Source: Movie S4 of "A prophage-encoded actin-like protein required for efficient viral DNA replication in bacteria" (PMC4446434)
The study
The authors examine AlpC, an actin-like protein encoded by the prophage CGP3 in the genome of the bacterium Corynebacterium glutamicum, and ask how it behaves in cells and what it does for the phage.

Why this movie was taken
It is a photobleaching (FRAP) experiment. Cells carry AlpC-mCherry on a plasmid under its native promoter, switched on with 5 µM mitomycin C, and lie on a BHI agar pad at 30 °C. After the first image, a 561 nm laser pulse (0.01 s) bleaches part of an AlpC-mCherry filament; the white circle marks the bleaching spot. All three panels show the same field in false colour (black-red-yellow, brighter is more mCherry): left, original; middle, after background (BG) normalization; right, with compensation for bleaching caused by imaging. Images are 10 s apart; the last clock reads 290 s. Scale bar 2 µm.

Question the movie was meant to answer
What happens to AlpC-mCherry fluorescence in the bleached region, and in the rest of the cell, over time?

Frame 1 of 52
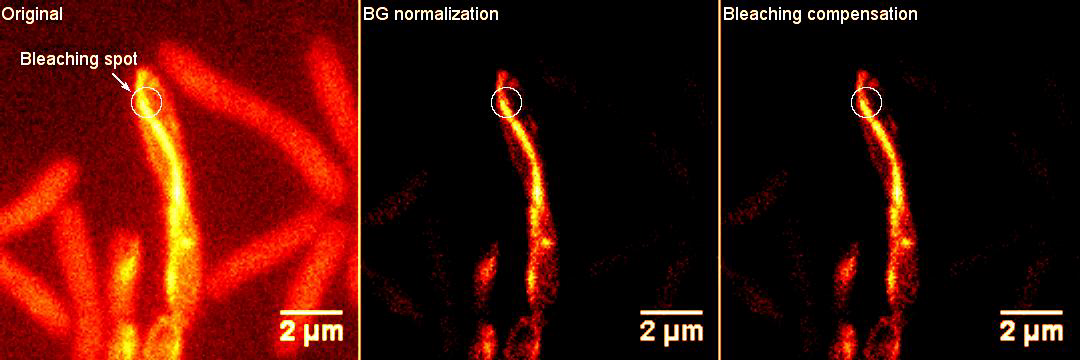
The system is a *Corynebacterium glutamicum* cell whose resident prophage, CGP3, has been provoked by DNA damage. Mitomycin C crosslinks DNA and triggers the SOS response, through which CGP3 is known to be induced (PMC6173762); here it also switches on AlpC-mCherry from AlpC's native promoter. Actin-like ParM grows and collapses as it hydrolyses ATP. AlpC also hydrolyses ATP but is not thought to show that instability; its filaments seem to bundle and may slide along each other (PMC5539076).

One cell has assembled much of its AlpC into a long, gently curved filament or bundle, about 7.5 µm along the cell axis. In other work AlpC at native levels forms short, straight filaments and overproduced AlpC forms long, curved ones (PMC5539076), so extra plasmid-borne AlpC probably contributes. Uneven brightness suggests that the number of bundled strands varies, and weaker signal beside it is probably unassembled AlpC or thinner polymer. Most neighbours are dim and even, so induction or expression probably differs between cells.

The filament is still unbleached, bright inside the circle near one cell end. Bleaching will destroy mCherry there without necessarily removing AlpC. Recovery would mean that fluorescent AlpC enters from elsewhere, first by diffusion of free subunits and then by exchange, growth or sliding of polymer; a lasting gap would indicate stable polymer.

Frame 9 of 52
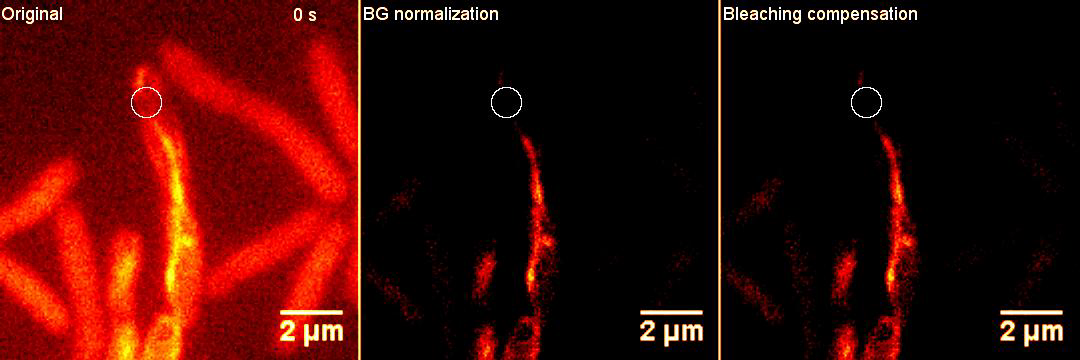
The laser pulse has destroyed mCherry fluorescence in the filament near the cell end, so the 0 s image marks the start of the recovery test. AlpC itself is probably still polymerized there, carrying dark mCherry, because bleaching alone need not cut a filament. The dark stretch reaches about 0.6 µm past the circle toward mid-cell, and only a faint remnant is left at the pole, so the beam probably spread beyond its target.

The rest of the filament keeps its course but is also dimmer. The cell's signal outside the circle falls by roughly a quarter, while the bright neighbour loses about 5% and dim cells almost nothing. The diffuse signal beside the filament is graded: lowest at the circle, intermediate just behind it and highest toward the far end, whereas before the pulse it was nearly level. Stray laser light could explain this, or unassembled AlpC bleached near the pole has begun to mix through the cell but has not finished. The long remaining fluorescent stretch and the diffuse AlpC can still supply labelled subunits, but there is no recovery to judge yet.

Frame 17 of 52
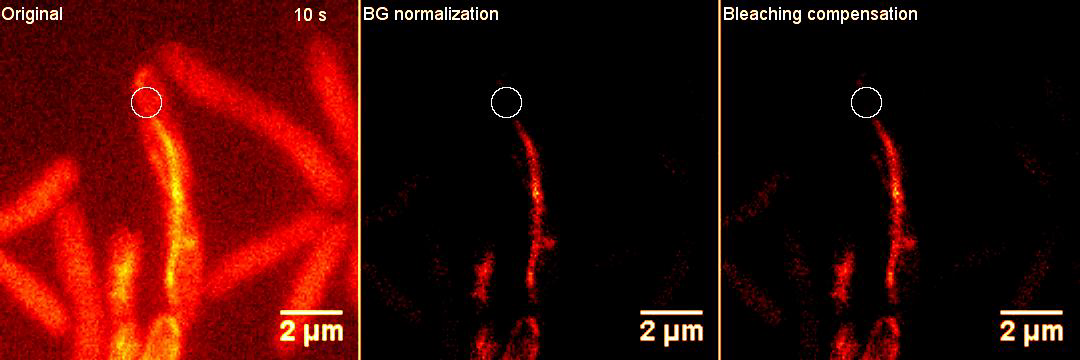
Unassembled AlpC is probably refilling the bleached end by diffusion. Between 0 and 10 s the signal inside the circle nearly doubles in the original panel, and it rises about as much beside the filament's path as on it. The diffuse signal just behind the circle rises too, while that toward the far end falls by about 15%, more than the few per cent lost by neighbours, so the gradient left by the pulse is levelling out. Background normalization removes this dim, even signal, which is why the circle looks empty in both corrected panels. In fixed cells of the companion experiment the bleached spot shows almost no such rise, so reversible darkening of mCherry is an unlikely cause.

The polymer itself has barely recovered: no line crosses the circle. The filament's fluorescent edge, however, has moved up to about 0.1 µm from the rim, some 0.4–0.5 µm nearer than at 0 s, as a thin, tapering tip. Labelled AlpC may be adding to or exchanging into partly bleached polymer there, or the filament may be growing or sliding toward the pole; diffuse signal raising a faint tip above threshold could contribute.

The bright patches along the rest of the filament, especially near its far end, have weakened, while the side projection stays in place, so the overall polymer arrangement persists.

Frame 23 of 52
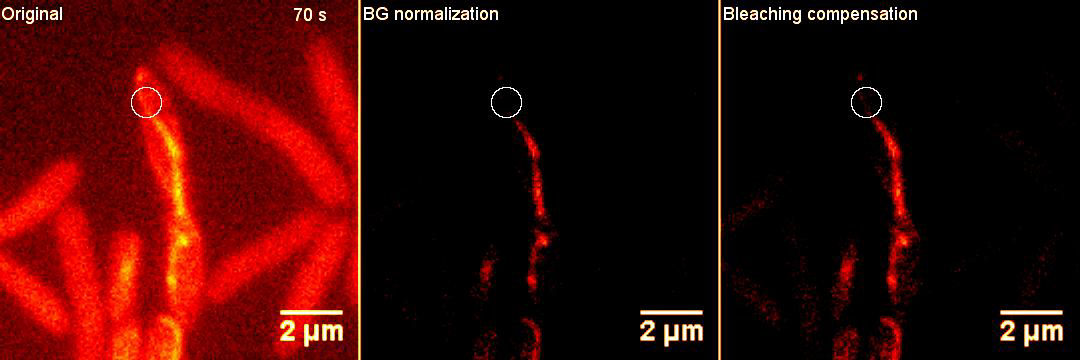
AlpC polymer has not refilled the bleached stretch by 70 s, although diffuse AlpC has. After its jump at 10 s the circle's signal stays nearly level to 60 s in the original panel, with the filament's path only slightly brighter than the cytoplasm beside it. The polar remnant flickers, and the filament edge stays mostly close to the rim it reached at 10 s without advancing steadily. Labelled free subunits are therefore probably available within the bleached end, and their slow entry into polymer points to slow exchange rather than to lack of supply.

Farther along, the side projection, stable until about 30 s, draws in toward the main filament and by 60–70 s has become a bright kink. The filament just poleward of it thins and looks nearly interrupted. Bundled strands are probably bending, sliding or partly separating there; local subunit loss or tilt out of focus could also explain the gap. Imaging bleaching adds to the general dimming, but cannot by itself reshape a filament. In the fixed companion cell the AlpC pattern keeps its shape, so this rearrangement belongs to living cells.

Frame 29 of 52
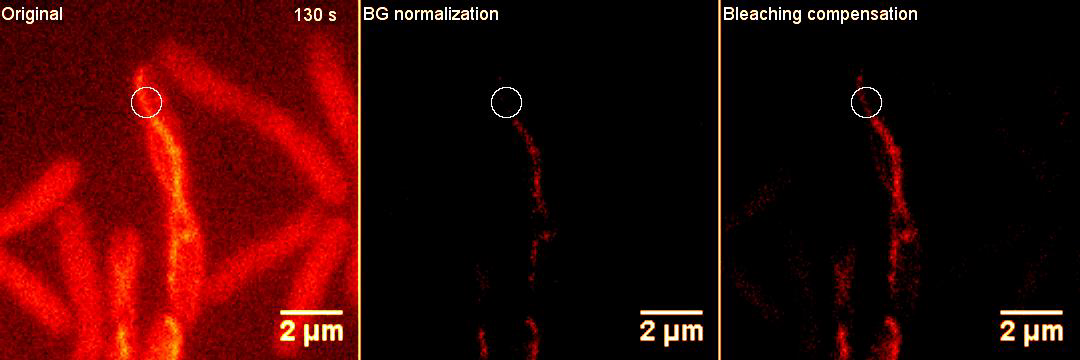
AlpC polymer in the bleached stretch is beginning to regain fluorescence, from 80 s onward. A faint thread follows the filament's old path through the circle at 80–90 s, nearly vanishes at 100 s and returns at 110–130 s. It is also visible without compensation, where the path brightens while the cytoplasm beside it does not, so amplified noise alone does not explain it. At 80–90 s the thread is brightest in the polar half of the circle, next to the polar remnant, rather than at the filament's edge. Labelled AlpC may therefore enter along the bleached polymer from the free pool, or a strand may slide in from the remnant; simple outgrowth from the mid-cell edge fits less well. Its coming and going suggests that strands near the pole also move in and out of focus.

The rest of the polymer loses its bright patches and becomes more even after compensation, consistent with labelled AlpC leaving dense bundles, though focus drift or incomplete compensation could contribute. The kink fades after about 100 s. Beside it, the apparent gap looks bridged again at 130 s, so the polymer was probably thinned or out of focus there rather than severed. A faint parallel strand flanks the upper filament intermittently, supporting a loose bundle.

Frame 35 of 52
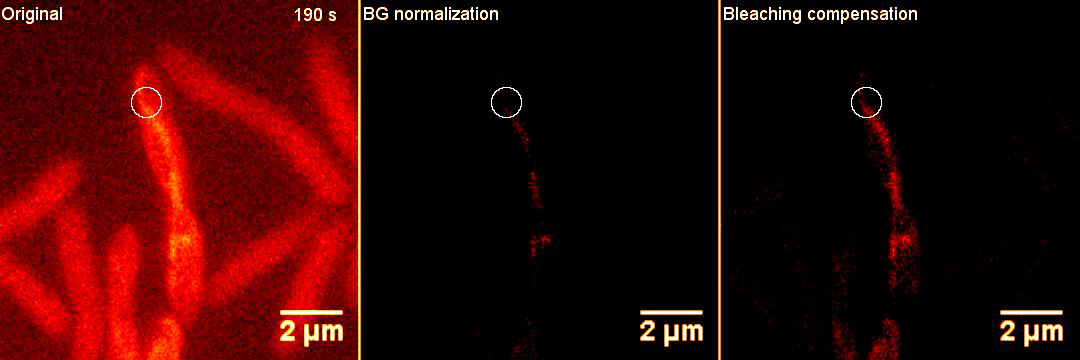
AlpC polymer near the bleached stretch is now regaining fluorescence from the filament side. The faint thread of 120–130 s is lost at 140–150 s, when the diffuse signal in the circle and the polar remnant also dim, so the polar end probably tilted or drifted out of focus. From 160 s the fluorescent edge reaches the circle's mid-cell rim, and it lies just inside at 170–190 s, roughly 0.5 µm closer to the pole than at 150 s. Elongation, sliding or subunit exchange at the boundary could each do this. By 180–190 s the circle as a whole is about as bright, in the uncompensated display, as the rest of this dimmed cell on average. Much of that is diffuse AlpC; the polymer inside remains a thin, weak line, so its recovery is slow and partial.

The kink persists as a branch. By 140–170 s a strand veers to the opposite cell side, then a crosspiece and finally a compact patch remain, as strands probably loosen or re-bundle. Beyond it, the filament's sharp line dissolves into diffuse signal by 190 s. Depolymerization would fit, but a neighbour's bright polymer also weakens, so defocus or incomplete compensation probably contributes.

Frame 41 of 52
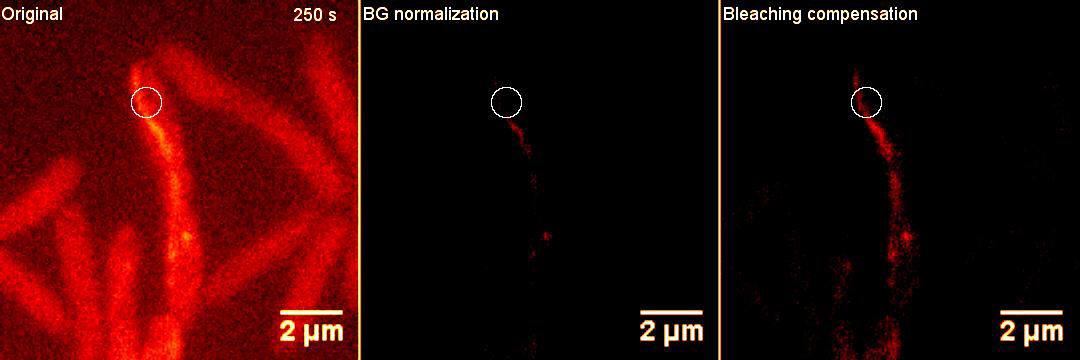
AlpC is redistributing along the cell: the brightest polymer now lies just mid-cellward of the bleached spot. At 190 s the background-normalized signal peaked nearer mid-cell; by 240–250 s that stretch has faded while the segment beside the circle stays bright. Labelled subunits may be adding there, or strands may be sliding and bundling toward the pole; a change in focus along the curved filament could mimic either.

Inside the circle, AlpC polymer has become a recognisable line again. A strand lies on the polar side at 200–220 s, and at 230–250 s a thin, continuous line joins the bright filament to it along the filament's old path through the circle's flank. It is visible in three successive images, and in the original panel this path is clearly brighter than the cytoplasm next to it, so labelled AlpC has entered the bleached stretch rather than only flickered there. Recovery remains partial, because the line is much thinner and dimmer than the filament beside it.

The crosspiece contracts to a fluctuating spot, compact and bright at 240 s, probably a strand end or crossing. Beyond it, lines reappear on both cell sides at 230 s, so the diffuse signal at 190 s did not mean complete depolymerization.

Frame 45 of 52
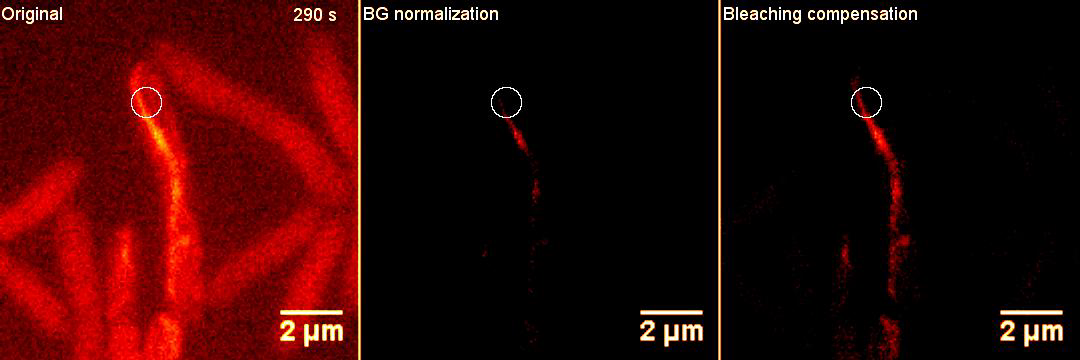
AlpC polymer keeps a thin, dim bridge across the bleached stretch, although far dimmer than the filament beside it. The line of 230–250 s weakens and breaks up at 260–270 s, re-forms at 280 s, and by 290 s runs sharply from the bright filament through the circle's near flank toward the pole, in the original as well as the compensated panel. Labelled AlpC has probably entered by slow subunit exchange, elongation or strand sliding. The repeated return of the line along the same path fits a bleached polymer that stayed in place and is regaining labelled subunits, but its flicker also shows that strand position or focus still varies. Recovery of the polymer stays partial after nearly five minutes.

The rest of the filament tightens: the patchy mid-cell signal becomes a more continuous line by 270–290 s, while the side spot dims but persists. Strands are probably re-bundling, though the simultaneous brightening of two segments at 280 s suggests that focus contributes. A neighbour's diffuse AlpC also sharpens into a short streak near its tip from 270 s, either assembling polymer or bringing it into focus.

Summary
Mitomycin C damages DNA, and the CGP3 prophage gene for AlpC responds, so some *C. glutamicum* cells build AlpC-mCherry into long polymers. AlpC hydrolyses ATP, and its filaments are thought to bundle and slide rather than collapse as ParM does (PMC5539076); this movie tests whether the polymer exchanges subunits. One living cell starts with a continuous filament or bundle about 7.5 µm long. The pulse darkens its polar stretch beyond the circle and dims the rest of the cell by about a quarter (0 s). Within 10 s diffuse signal nearly doubles in the circle while it falls at the far end, as expected if free AlpC spreads through the cell. The polymer gap stays open through 70 s, while a side projection draws in and becomes a kink. Faint, intermittent threads cross the gap from 80 to 130 s. From 160 to 190 s the fluorescent edge reaches the circle's mid-cell rim, at 230–250 s a thin line crosses the circle, and at 290 s it does so again. AlpC polymer therefore persists as an overall structure while its strands rearrange and labelled AlpC slowly re-enters.

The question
The movie answers largely. AlpC-mCherry fluorescence in the bleached region drops at 0 s (frame 9) and returns in two steps. The fast step, complete by 10 s (frame 17), is even and dim, probably free AlpC; background normalization hides it. The slow step is a line along the filament's old path, intermittent at 80–130 s (frames 24–29) and clearer at 170–290 s (frames 33–45). By 180–250 s the circle is about as bright as the cell's own average in the original display, compared with roughly a third at 0 s, but the polymer inside stays thinner and dimmer than the filament beside it. The rest of the cell loses signal at the pulse, and afterwards dims about as much as its neighbours, so later losses are mostly imaging bleaching. The fixed companion experiment shows almost no recovery and no rearrangement, which argues against reversible mCherry darkening as the cause. Exchange, elongation and sliding of polymer remain unseparated.

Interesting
First, AlpC strands change arrangement within one cell: the side projection becomes a kink, then a crosspiece and spot (30–250 s), whereas fixed AlpC keeps its shape. The strands may slide, bend or re-bundle. I am fairly sure of rearrangement, less of the mechanism, because focus also varies. Fast 3D super-resolution imaging would test it, compared with an ATPase-dead AlpC in the few cells where it still forms filaments; purified AlpC-D301A did not polymerize (PMC5539076).

Second, polymer fluorescence does not return from one side only. At 80–90 s the thread is brightest next to the polar remnant, whereas from 160 s the edge advances from mid-cell. Exchange along a bleached polymer that stayed in place could give both; sliding strands could too. Confidence is low. Bleaching a mid-filament stripe would show whether it fills from one side, moves or refills evenly.

Third, AlpC differs greatly between neighbours: most are dim and even, while a few carry bright polymer, including one with curved signal along its outline at 10 s. CGP3 induction is known to vary between cells (PMC6173762), plasmid copy number may vary too, and assembly may need a threshold concentration. The difference is clear, its cause unknown. A phage-promoter reporter plus chromosomal AlpC-mCherry, followed by time lapse, would distinguish these.

